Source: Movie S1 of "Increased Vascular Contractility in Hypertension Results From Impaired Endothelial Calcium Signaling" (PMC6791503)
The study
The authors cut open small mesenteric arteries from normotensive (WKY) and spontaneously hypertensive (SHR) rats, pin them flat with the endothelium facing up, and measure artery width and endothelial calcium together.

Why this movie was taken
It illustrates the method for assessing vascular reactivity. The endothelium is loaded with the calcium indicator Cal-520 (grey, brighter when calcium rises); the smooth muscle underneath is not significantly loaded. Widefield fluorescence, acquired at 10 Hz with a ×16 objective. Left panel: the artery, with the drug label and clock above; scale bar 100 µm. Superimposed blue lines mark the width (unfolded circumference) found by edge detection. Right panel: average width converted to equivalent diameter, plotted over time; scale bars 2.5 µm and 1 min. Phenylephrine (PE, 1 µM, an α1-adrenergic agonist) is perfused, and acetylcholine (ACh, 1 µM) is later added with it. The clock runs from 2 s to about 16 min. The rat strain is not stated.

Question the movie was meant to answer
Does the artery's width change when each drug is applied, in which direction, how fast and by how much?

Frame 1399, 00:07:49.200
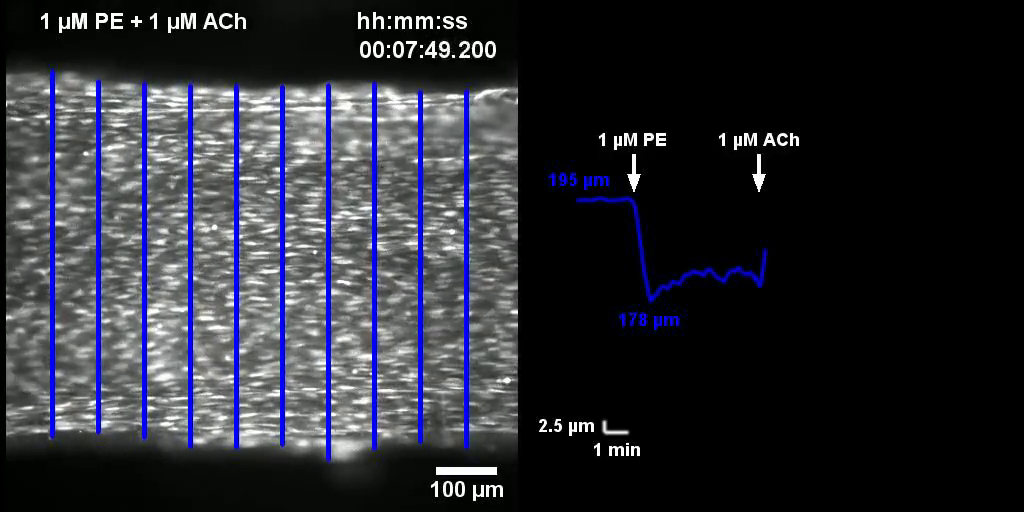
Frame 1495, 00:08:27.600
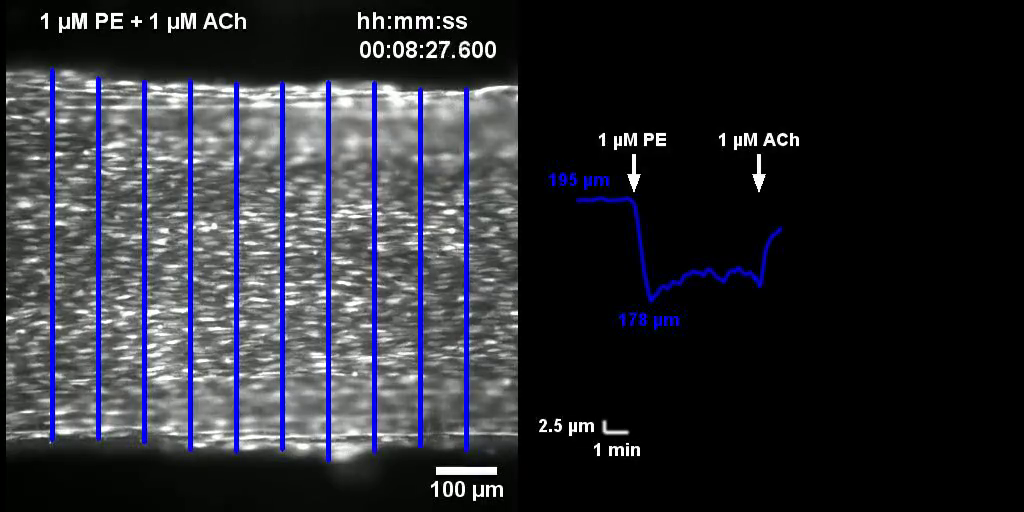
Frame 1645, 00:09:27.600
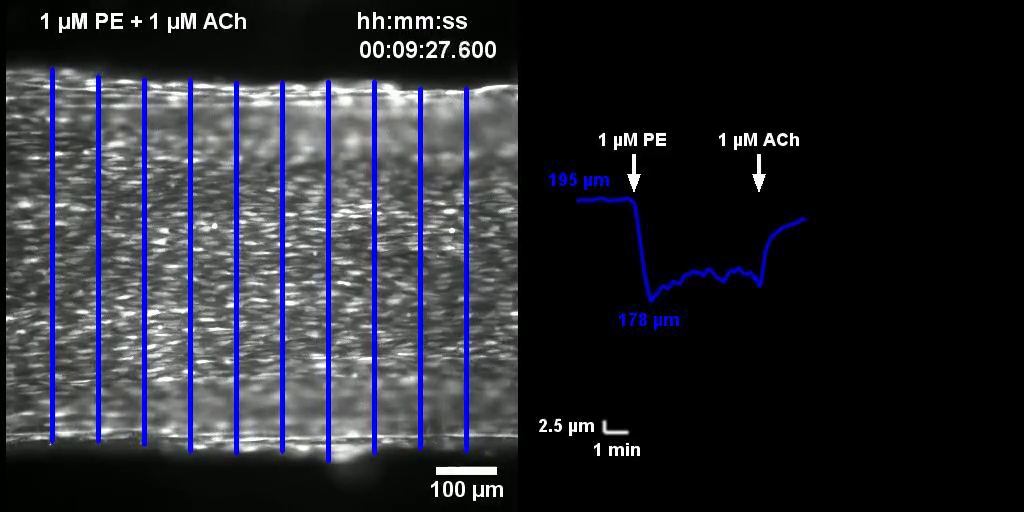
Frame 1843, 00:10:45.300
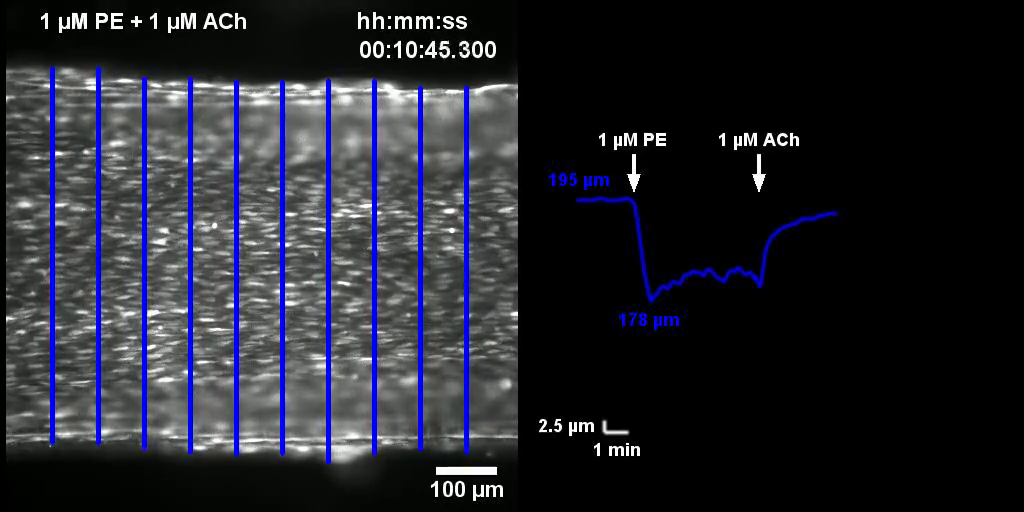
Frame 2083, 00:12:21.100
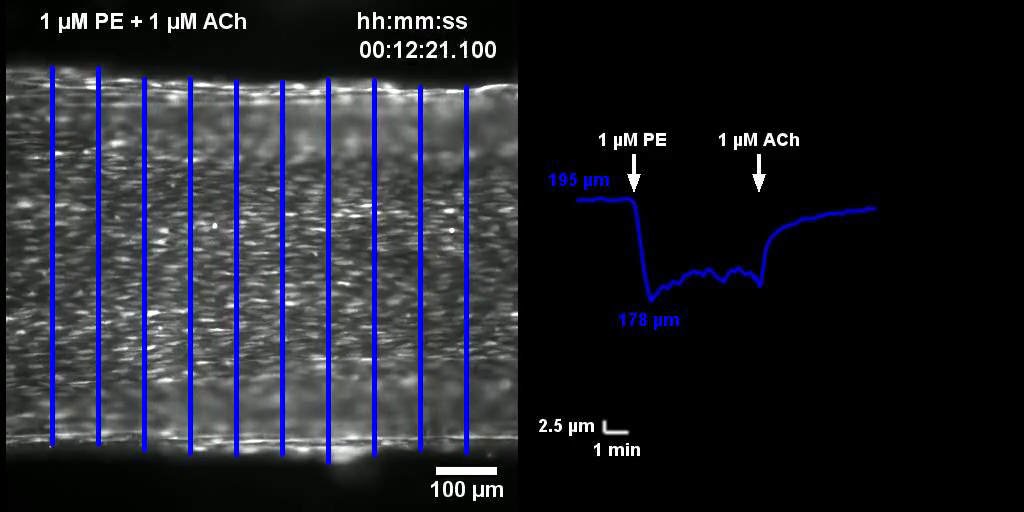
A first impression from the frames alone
Dilation completes and holds while endothelial calcium falls almost to rest. The frames show Cal-520 elevation falling to about half by 10:45 and about a tenth by 16:01, while diameter rises from about 186 to 194 µm and then stays flat. Width and bulk calcium are therefore uncoupled: the same calcium level goes with more dilation late than early. Possible causes are signalling by low or local calcium below widefield detection, calcium-independent maintenance of nitric oxide synthase by phosphorylation, lasting cGMP-dependent desensitization of muscle, or fading of the phenylephrine drive. The first three are inferences from known physiology.

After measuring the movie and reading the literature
Artery stays relaxed as its calcium signal fades
In one artery, after acetylcholine, the vessel kept widening to almost its resting width over eight minutes while the average calcium signal in its lining cells fell by roughly 75 to 90 percent; why it stayed wide was not tested.

The limits come first. This is one artery. There is no phenylephrine-only time control, no acetylcholine washout, no late blocker and no bleach control, and the one source figure described as pairing calcium with diameter, Fig S2C, could not be displayed. The cause of the effect is therefore untested, and the effect itself may already be plotted there.

What is seen is clear. Phenylephrine narrows the vessel from 195 to about 182 µm. Acetylcholine nearly doubles mid-sheet Cal-520 brightness within about 10 s, and the vessel widens. Over the next eight minutes the calcium rise falls to 54% at 10:45 and 10% at 16:01, while width climbs to 194 µm, still creeping at 0.2 µm/min. At equal bulk calcium the vessel is 11-12 µm wider late than early. Pattern tracking that ignores brightness confirms the recoil. An assumed bleach rate raises the final residual to 25%, so 'almost to rest' is too strong. Cells differ: 109 of 439 keep more than a quarter of their own rise uncorrected, 246 of 439 corrected.

Is dilation uncoupled from calcium? Not shown. Early, relaxation lags, with parts of about 9 and 170 s; late, width nears a ceiling. A lagged, saturating calcium drive fits to 0.17-0.18 µm if half-saturation is a few percent of the peak rise, and a near-linear one fails. But a drive that simply stays on fits equally well. The fit therefore does not choose between spare calcium signalling and calcium-independent maintenance; I prefer the former (0.55) because it needs nothing extra.

The bulk mean hides some activity. At the end 31 of 373 cells flicker, against 6 of 403 at baseline and 1 of 264 gaps between cells. That they hold the dilation is inference, and some counts speak against it: flickering falls from 115 of 379 while width rises, and phenylephrine alone shows 17 of 380 cells, with 9 of 260 gaps from movement, in a constricted vessel. Fading phenylephrine tone also stays open: its drift before acetylcholine, +0.15 to +0.36 µm/min on larger swings, is similar to the late creep, though not to the fast first phase.

The source text says movement spoiled time-dependent calcium traces and uses only the early rise. The same group has since reported sustained acetylcholine calcium oscillations and, separately, 20-minute diameter recordings; very few calcium channels can dilate an artery maximally. What remains is a well-measured single example of a known kind. The other two movies cannot test it.

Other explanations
1. Calcium-independent maintenance (phosphorylated NO synthase) or lasting cGMP effect on muscle: about 0.20. For: K=0 fits equally well. Against: not needed. In mouse cremaster arterioles ACh raised no cGMP and dilation survived loss of guanylyl cyclase, a different bed. Untested here. 
2. Fading phenylephrine tone as main cause of the late slow phase: about 0.20. For: tone fades in this movie from about 177 to 182-183 µm before 330 s and slope is +0.15 to +0.36 µm/min over 325-400/440 s, comparable to the late creep of +0.22 µm/min; Fig 1A traces drift upward during PE. Against: slope sits on swings of 180.7-183.8 µm and width turned down just before ACh; it cannot explain the fast first phase. Not excluded without a time control. 
3. Bleaching or focus makes most of the calcium fall: about 0.05. Correction moves the bulk residual from 10 to 25%, so a fall of about 75% remains; dye loss or compartmentation not excluded. 
4. Edge detection: rejected.

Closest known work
Nearest opened: PMC10952239 (opened in part), same type of preparation. ACh (100 nM) calcium rises sharply, then sustained oscillations, compared at minutes 1 and 6; separately, diameter is plotted over 20 min recordings with PE then ACh in 8 arteries. Its captions describe the two as separate experiments. Left as new here: bulk calcium and width in one vessel over 8 min at 1 µM ACh, with hysteresis and a bound on half-saturation; only if source Fig S2C does not already show it. 
PMC6791503 (source, opened): same protocol, see above. 
PMC4836367 (opened in part): ACh wave gives way to asynchronous cell oscillations; no late dilation comparison in passages read. 
PMC3765507 (opened, abstract): few channels per cell give maximal dilation; different agonist. 
PMC4233915 (opened in part): review favouring event dynamics over global calcium; cites Schuster 2001 on simultaneous calcium and diameter, which I did not open. 
PMC6221078 (opened in part): conducted ACh dilation is sustained; no calcium imaging. 
PMC6692577 (opened in part): same width method. 
PMC13616743 (opened in part): ACh raises no cGMP in mouse arterioles.

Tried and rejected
Edge brightening as the source of width. Repeated frames. Saturation. Unbounded lag models were integrator-like and were dropped; single-lag saturating model poor, 0.87 µm. Linear dependence on bulk calcium. First oscillation screen mixed in movement and showed PE alone at 28.8% against late 22.6% of cells with >8% transients; affine warp still left movement on PE (14% of cells, 11% of gaps); local registration reduced it to 17/380 and 9/260. The claim that late flicker exceeds a clean PE-alone level is therefore not made. Searches found no matching simultaneous late-phase trace, but covered only titles and abstracts of open papers.

